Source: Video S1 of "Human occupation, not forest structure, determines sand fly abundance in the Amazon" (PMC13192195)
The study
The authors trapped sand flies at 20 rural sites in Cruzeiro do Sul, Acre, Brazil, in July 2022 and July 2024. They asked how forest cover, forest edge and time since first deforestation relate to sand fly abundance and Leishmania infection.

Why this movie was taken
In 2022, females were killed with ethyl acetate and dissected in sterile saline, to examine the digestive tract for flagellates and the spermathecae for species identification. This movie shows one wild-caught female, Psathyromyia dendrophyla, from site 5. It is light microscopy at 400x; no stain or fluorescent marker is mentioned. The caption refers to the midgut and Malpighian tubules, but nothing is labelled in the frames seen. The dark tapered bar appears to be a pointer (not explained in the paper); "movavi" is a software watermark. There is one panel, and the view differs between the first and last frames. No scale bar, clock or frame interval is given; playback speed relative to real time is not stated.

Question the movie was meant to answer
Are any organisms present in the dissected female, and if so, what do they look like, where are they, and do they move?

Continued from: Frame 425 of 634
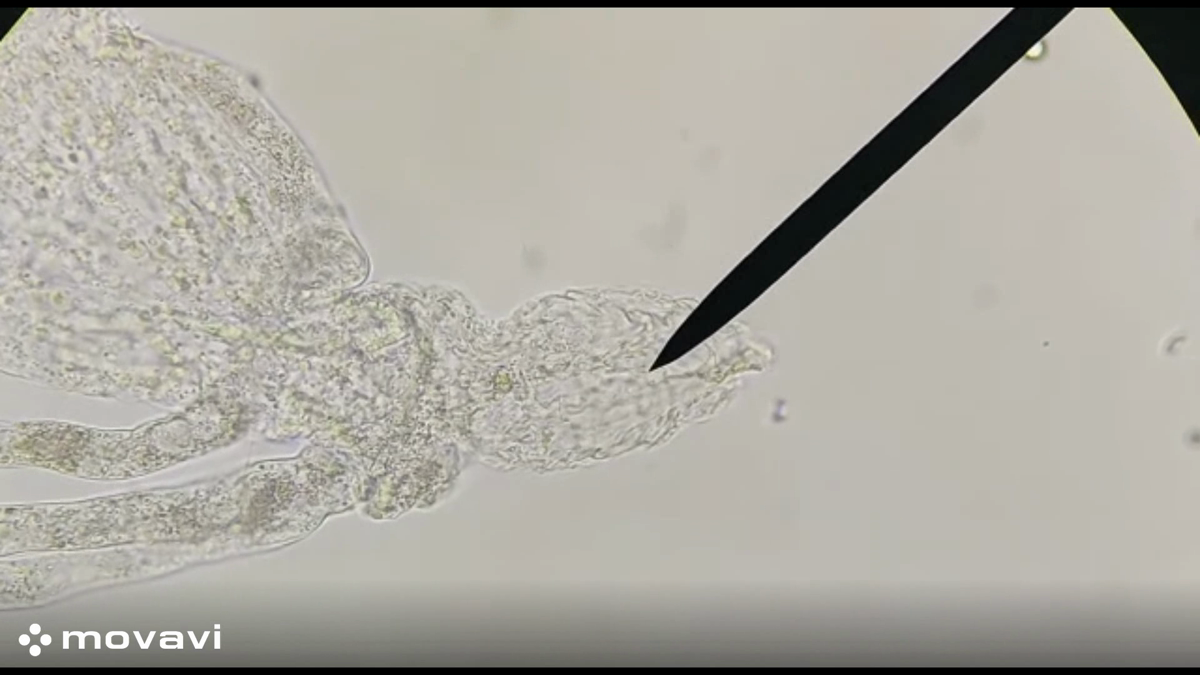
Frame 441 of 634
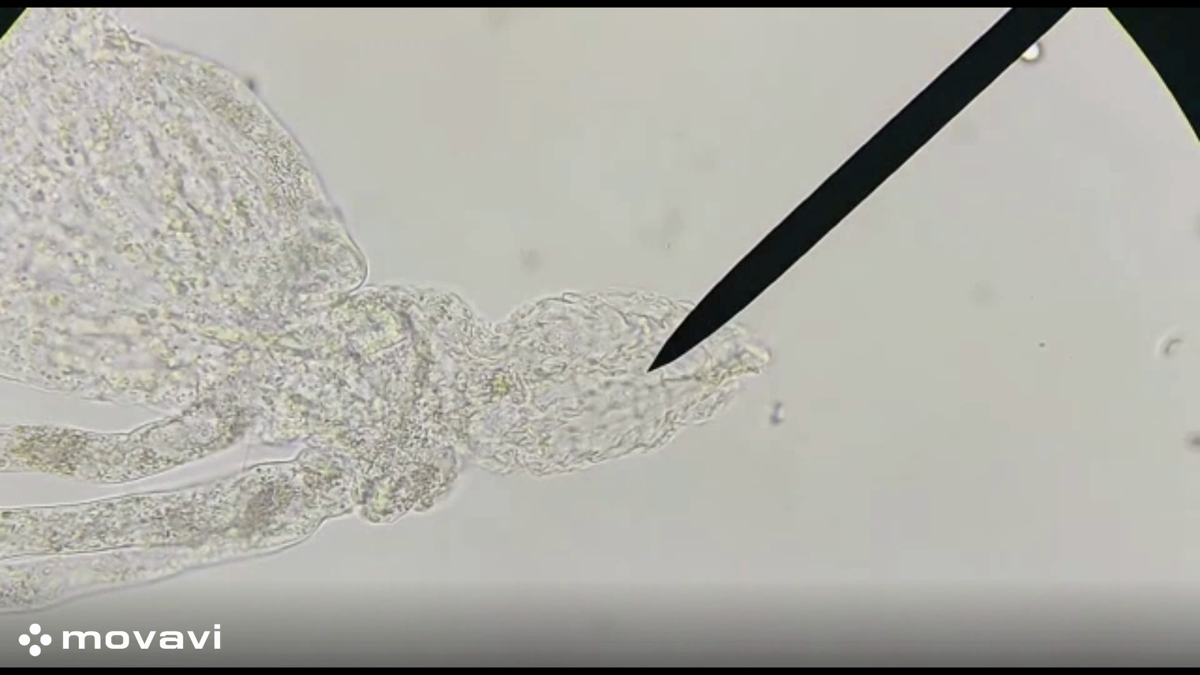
The gut and Malpighian tubules remain still, with no contraction in the midgut sac, collar or marked lobe. The short wavy lines along the lobe's margins stay in place from frame to frame and only look a little crisper at the end, when the image tone also shifts. That persistence again favours fixed wall structure over a swimming population, although the interval is short and attached flagellates with small beats could still be missed.

A darker seam runs along the lobe's midline from the pointer to its denser, refractile tip. If this is hindgut, the seam is probably the collapsed lumen or a fold in its lining; in insects generally, the hindgut is lined by thin cuticle, which pleats when the tube is empty and could produce such lines. Nothing emerges from the tip, and the speck just beyond it holds its position, so no organism can be identified here.

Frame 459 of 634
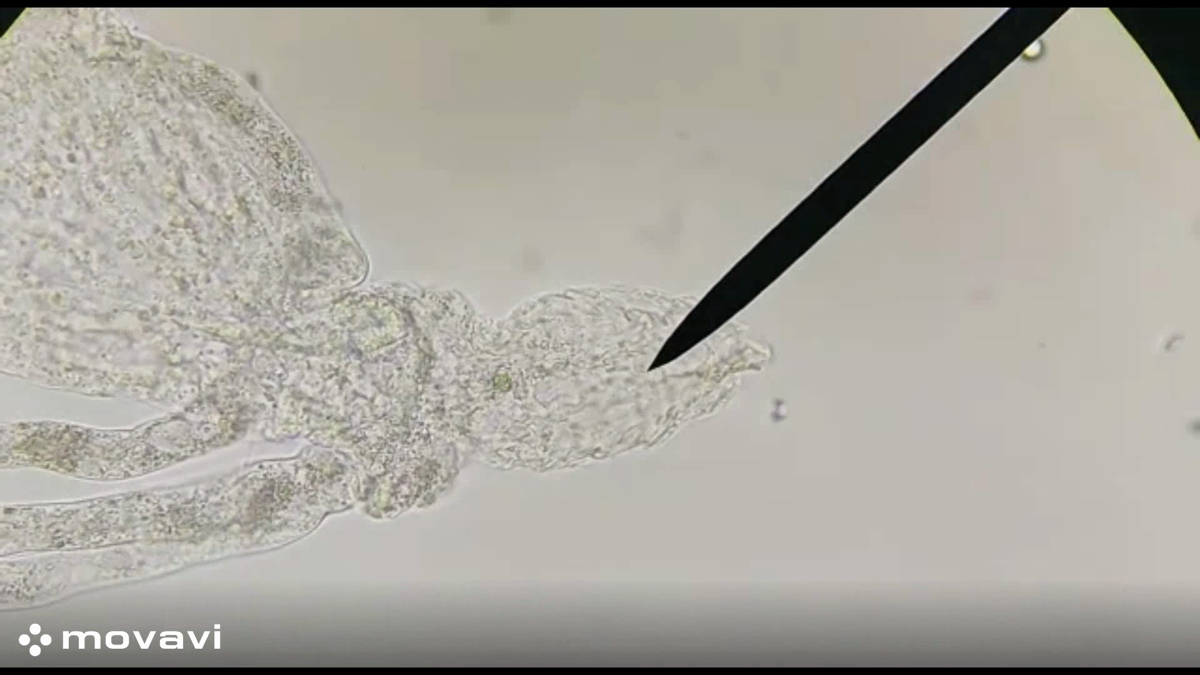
The gut and Malpighian tubules again show no movement of their own: the midgut sac, collar and marked lobe keep their outlines, and the flicker in tone comes from the lighting. The wavy lines along the lobe's upper margin keep the same arrangement throughout, so they still look more like folded lining or muscle than swimming organisms, although attached flagellates with fine beats are not excluded.

A small, dense, rounded inclusion just beyond the collar offers another check. It stays in the same place relative to the surrounding folds, so nothing visibly pushes or carries it along. If it lies inside the hindgut, it could be a concretion of excretory waste, since insect Malpighian tubules commonly empty urates into the gut near here; a clump of cells or trapped debris is also possible. No worm or flagellate can be identified.

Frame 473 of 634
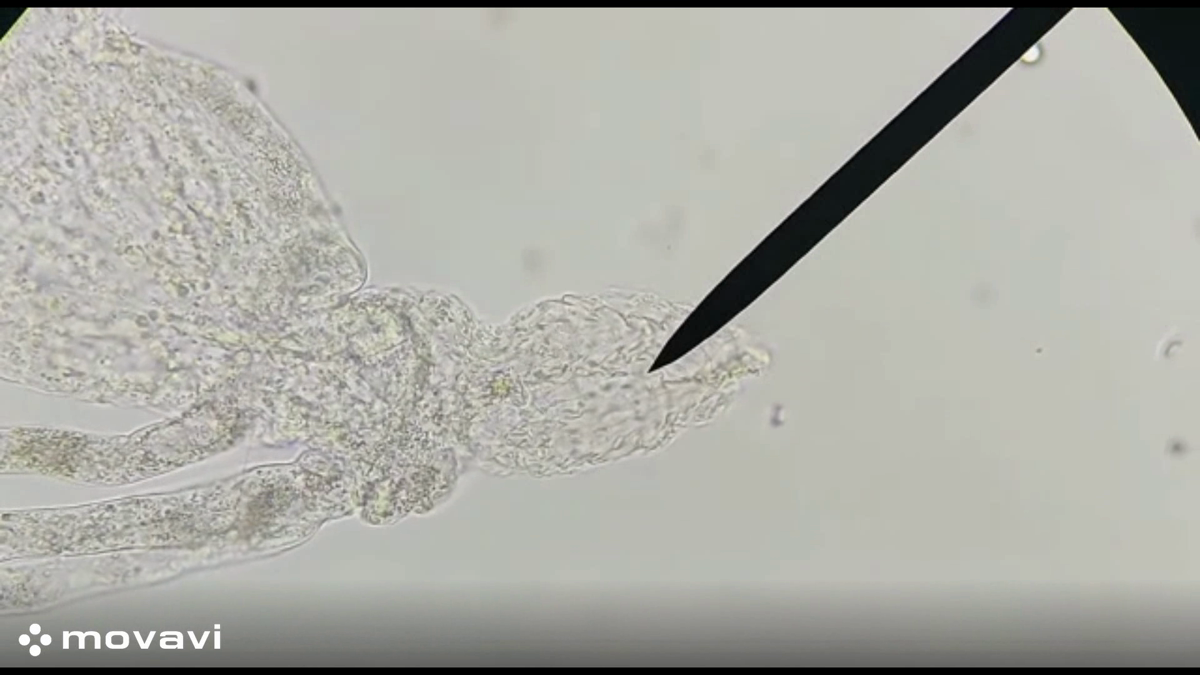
The gut and Malpighian tubules still show no movement of their own. A small, early focus shift brings a different depth of the marked lobe into view, and the tissue then holds the same pattern to the end of the interval.

At this depth the short wavy lines sharpen along both margins, while the rounded inclusion near the collar loses its crisp outline. The two therefore probably lie at different levels, as they would if the lines belonged to the wall and the inclusion sat in the lumen, but this focus change alone cannot prove it. Small dark spots also appear in the smoother tissue beside the midline seam. They stay in place, so they could be nuclei or granules in the wall cells, although attached organisms seen end-on are possible too.

Nothing leaves the lobe's tip, and no worm or flagellate can be identified.

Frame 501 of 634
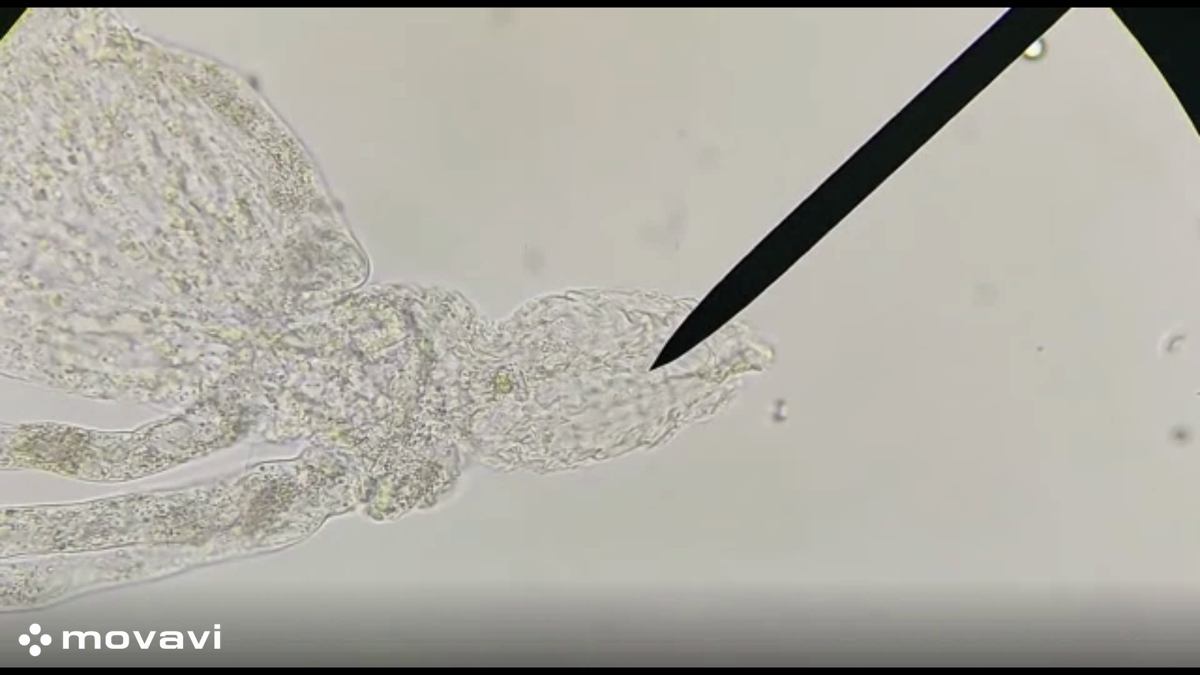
The gut and Malpighian tubules still do nothing of their own: the midgut sac, collar and marked lobe keep their positions, and the speck beyond the lobe's tip stays beside it, so neither muscle contraction nor saline flow is evident. Only focus and lighting change.

As the focal depth shifts, the rounded inclusion near the collar regains its crisp edge, while the small dark spots beside the midline seam become less distinct. This reversal supports the earlier idea that the inclusion lies at a different level from those spots. It remains in place, more like a waste concretion or trapped debris than a motile organism, though its identity is unproven.

The lobe's upper margin now has a cleaner outline with the wavy lines inside it, which fits a pleated wall, probably hindgut. Its tip looks blunt and irregular, perhaps where the gut tore, yet nothing visibly swims out. Attached flagellates with fine beats remain possible, but none can be identified.

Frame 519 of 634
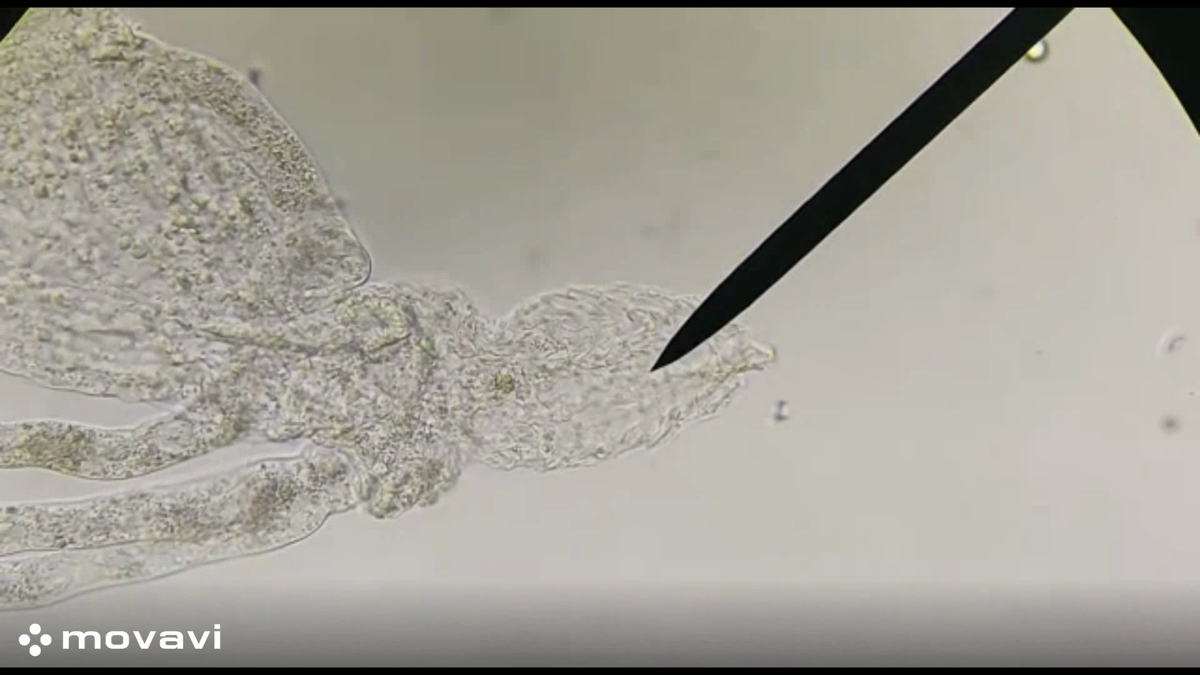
The gut and Malpighian tubules remain still: the sac, the collar where the tubules join and the marked lobe keep their outlines, and the speck beyond the lobe's tip does not drift away. Late in the interval the light becomes more oblique and the focus shifts slightly, giving the tissue stronger relief without any sign of a physiological response.

That relief shows the probable midgut sac covered with small rounded granules, densest along its margin. They could be lipid or secretory granules in the epithelial cells, or leftovers of digestion; they stay in place and do not behave like swimming parasites. A narrow ridge also runs from the sac into the collar and ends in a tight bend. It was faintly visible before and does not move, so it is more likely a fold of the gut junction or the base of a tubule than a live worm. Attached flagellates in the lobe remain possible but unidentified.

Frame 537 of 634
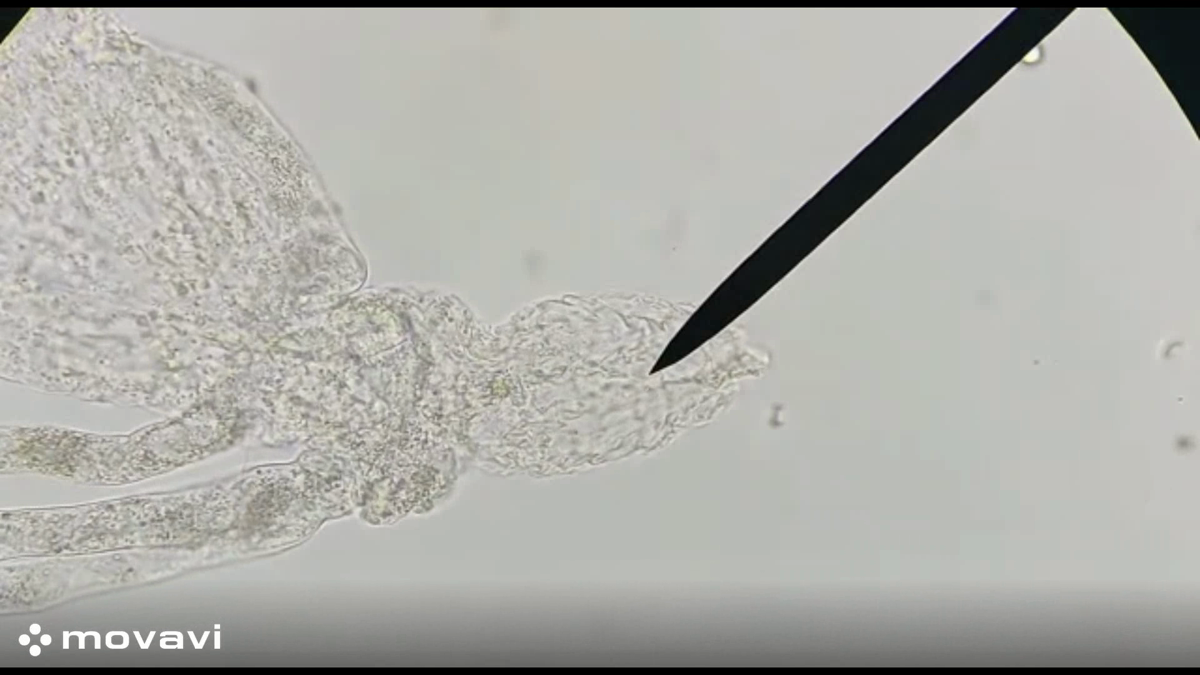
The gut and Malpighian tubules again show no movement of their own. The midgut sac, collar and marked lobe shift very slightly at the end, but the nearby specks move with them, so the whole preparation moved and no muscle shortened. The lighting swings early and the focus changes late.

At the new depth, the raised granules of the probable midgut look flatter, and lengthwise streaks run between them toward the collar. Their return with focus suggests a fixed layer of wall folds or muscle fibres at a different level from the granules. The ridge entering the collar also fades into the surrounding folds, which again fits gut or tubule tissue rather than a live worm.

The lobe's short wavy lines sharpen into rows of slanted, overlapping arcs along its upper margin. Such regular rows probably belong to pleated hindgut lining; in some insects this cuticle also carries small scales or spines. Attached flagellates remain possible, but none can be identified.

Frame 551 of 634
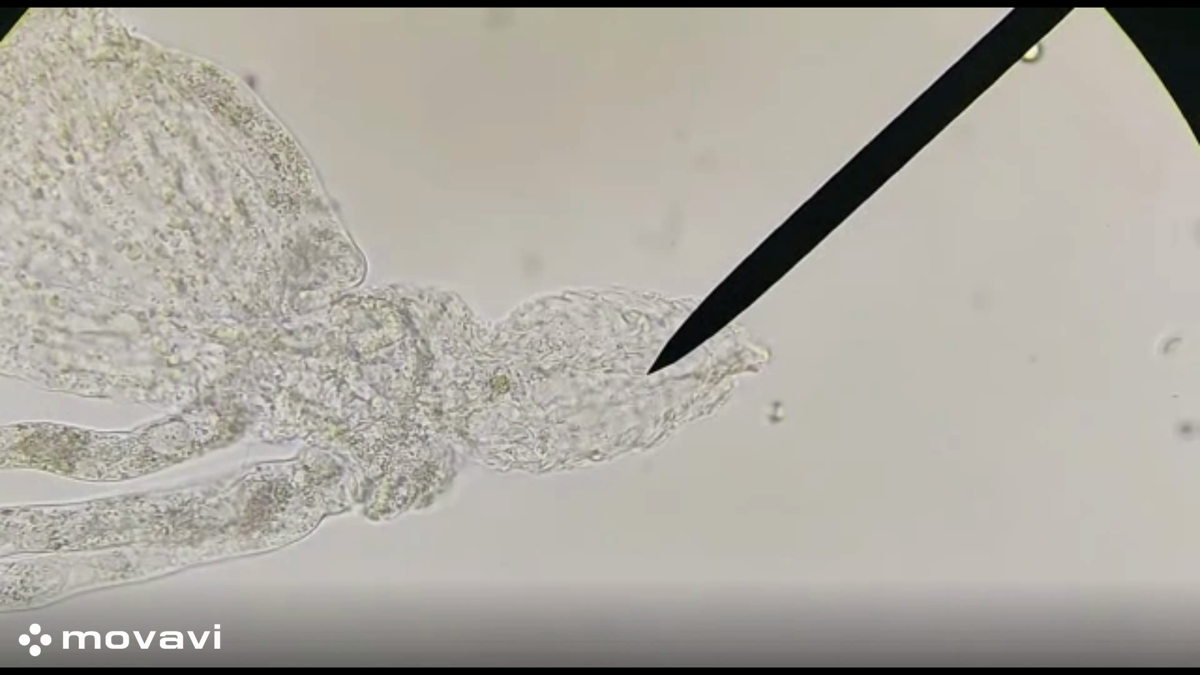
The gut and Malpighian tubules still make no movement of their own. The midgut sac, collar and marked lobe hold their outlines, and the speck beyond the lobe's tip stays beside it. Midway through, the focus moves to another depth as the lighting warms.

The new depth probably cuts closer to the middle of the organs. A densely granular band sharpens along the edge of the midgut sac, as expected if its epithelium is seen side-on, and rounded clear profiles appear in the tubules near the collar. These could be nuclei or vacuoles in the large tubule cells.

The rounded inclusion regains a crisp edge while the lobe's midline seam fades. The lobe's slanted arcs now look like shaggier, crowded short curves, so the regular rows described earlier partly depended on focus and are weaker evidence for hindgut scales or spines. Folded lining still fits; attached flagellates remain possible, but none can be identified.

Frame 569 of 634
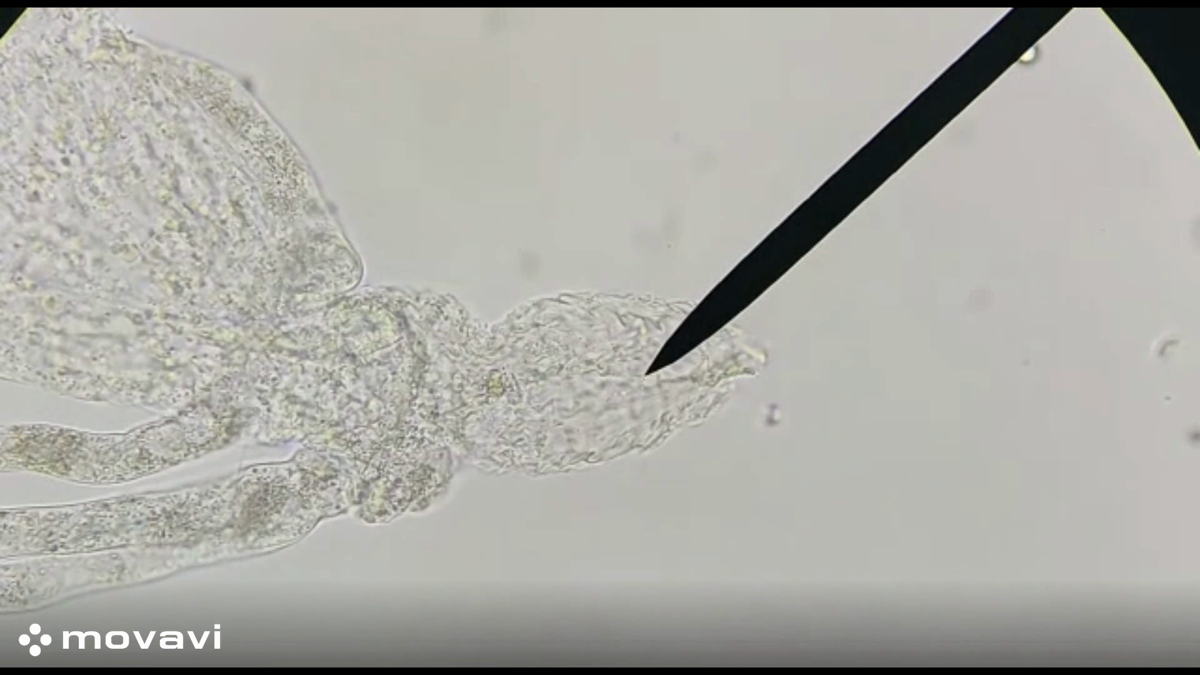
The gut and Malpighian tubules still show no movement of their own. The midgut sac, collar and marked lobe keep their outlines, and the tiny late displacement also carries the nearby specks, so it is not a contraction. The other change is a gradual shift in focal depth.

As the focus moves, the lobe's upper margin again shows bolder, slanted arcs, and its other half shows broad ripples running mostly lengthwise. The return of the arcs after the shaggier view suggests structures fixed at one depth, as in a pleated hindgut wall, rather than organisms changing position. The rounded inclusion near the collar softens and now sits among fine curved lines, perhaps small folds around it or a defocus effect, but it is not carried along the lobe.

Nothing leaves the lobe's tip. Attached flagellates with fine beats remain possible, but none can be identified.

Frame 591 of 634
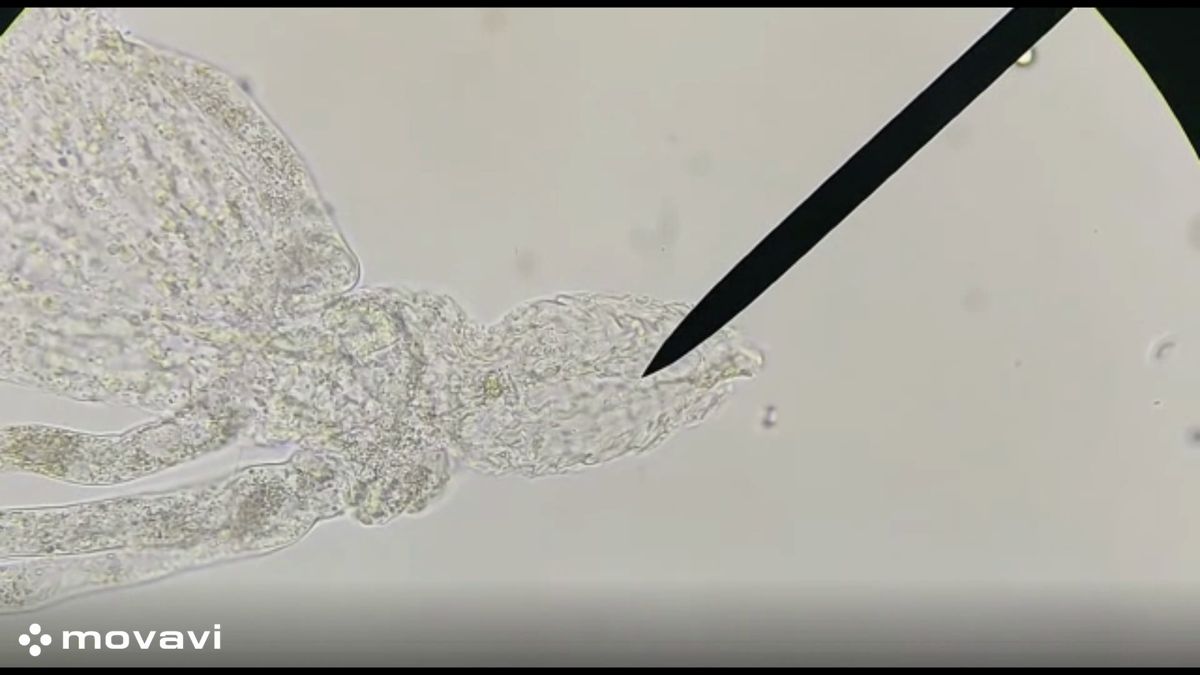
The gut and Malpighian tubules remain passive: the midgut sac, the collar where the tubules join and the marked lobe keep their shapes, while a very slight shift moves them together and the lighting warms. Focus hardly changes, and the lobe's slanted arcs, lengthwise ripples and rounded inclusion stay where they were, line for line. A crowd of moving organisms would have reshuffled that pattern, so this steadiness again favours a fixed, folded wall.

In the open saline, two tiny specks creep slightly in the same direction relative to a nearby curved particle. Their shared slow path points to weak drift of the fluid more than to random Brownian jostling or swimming. Nothing leaves the lobe's tip. Attached flagellates with fine beats remain possible, but none can be identified.

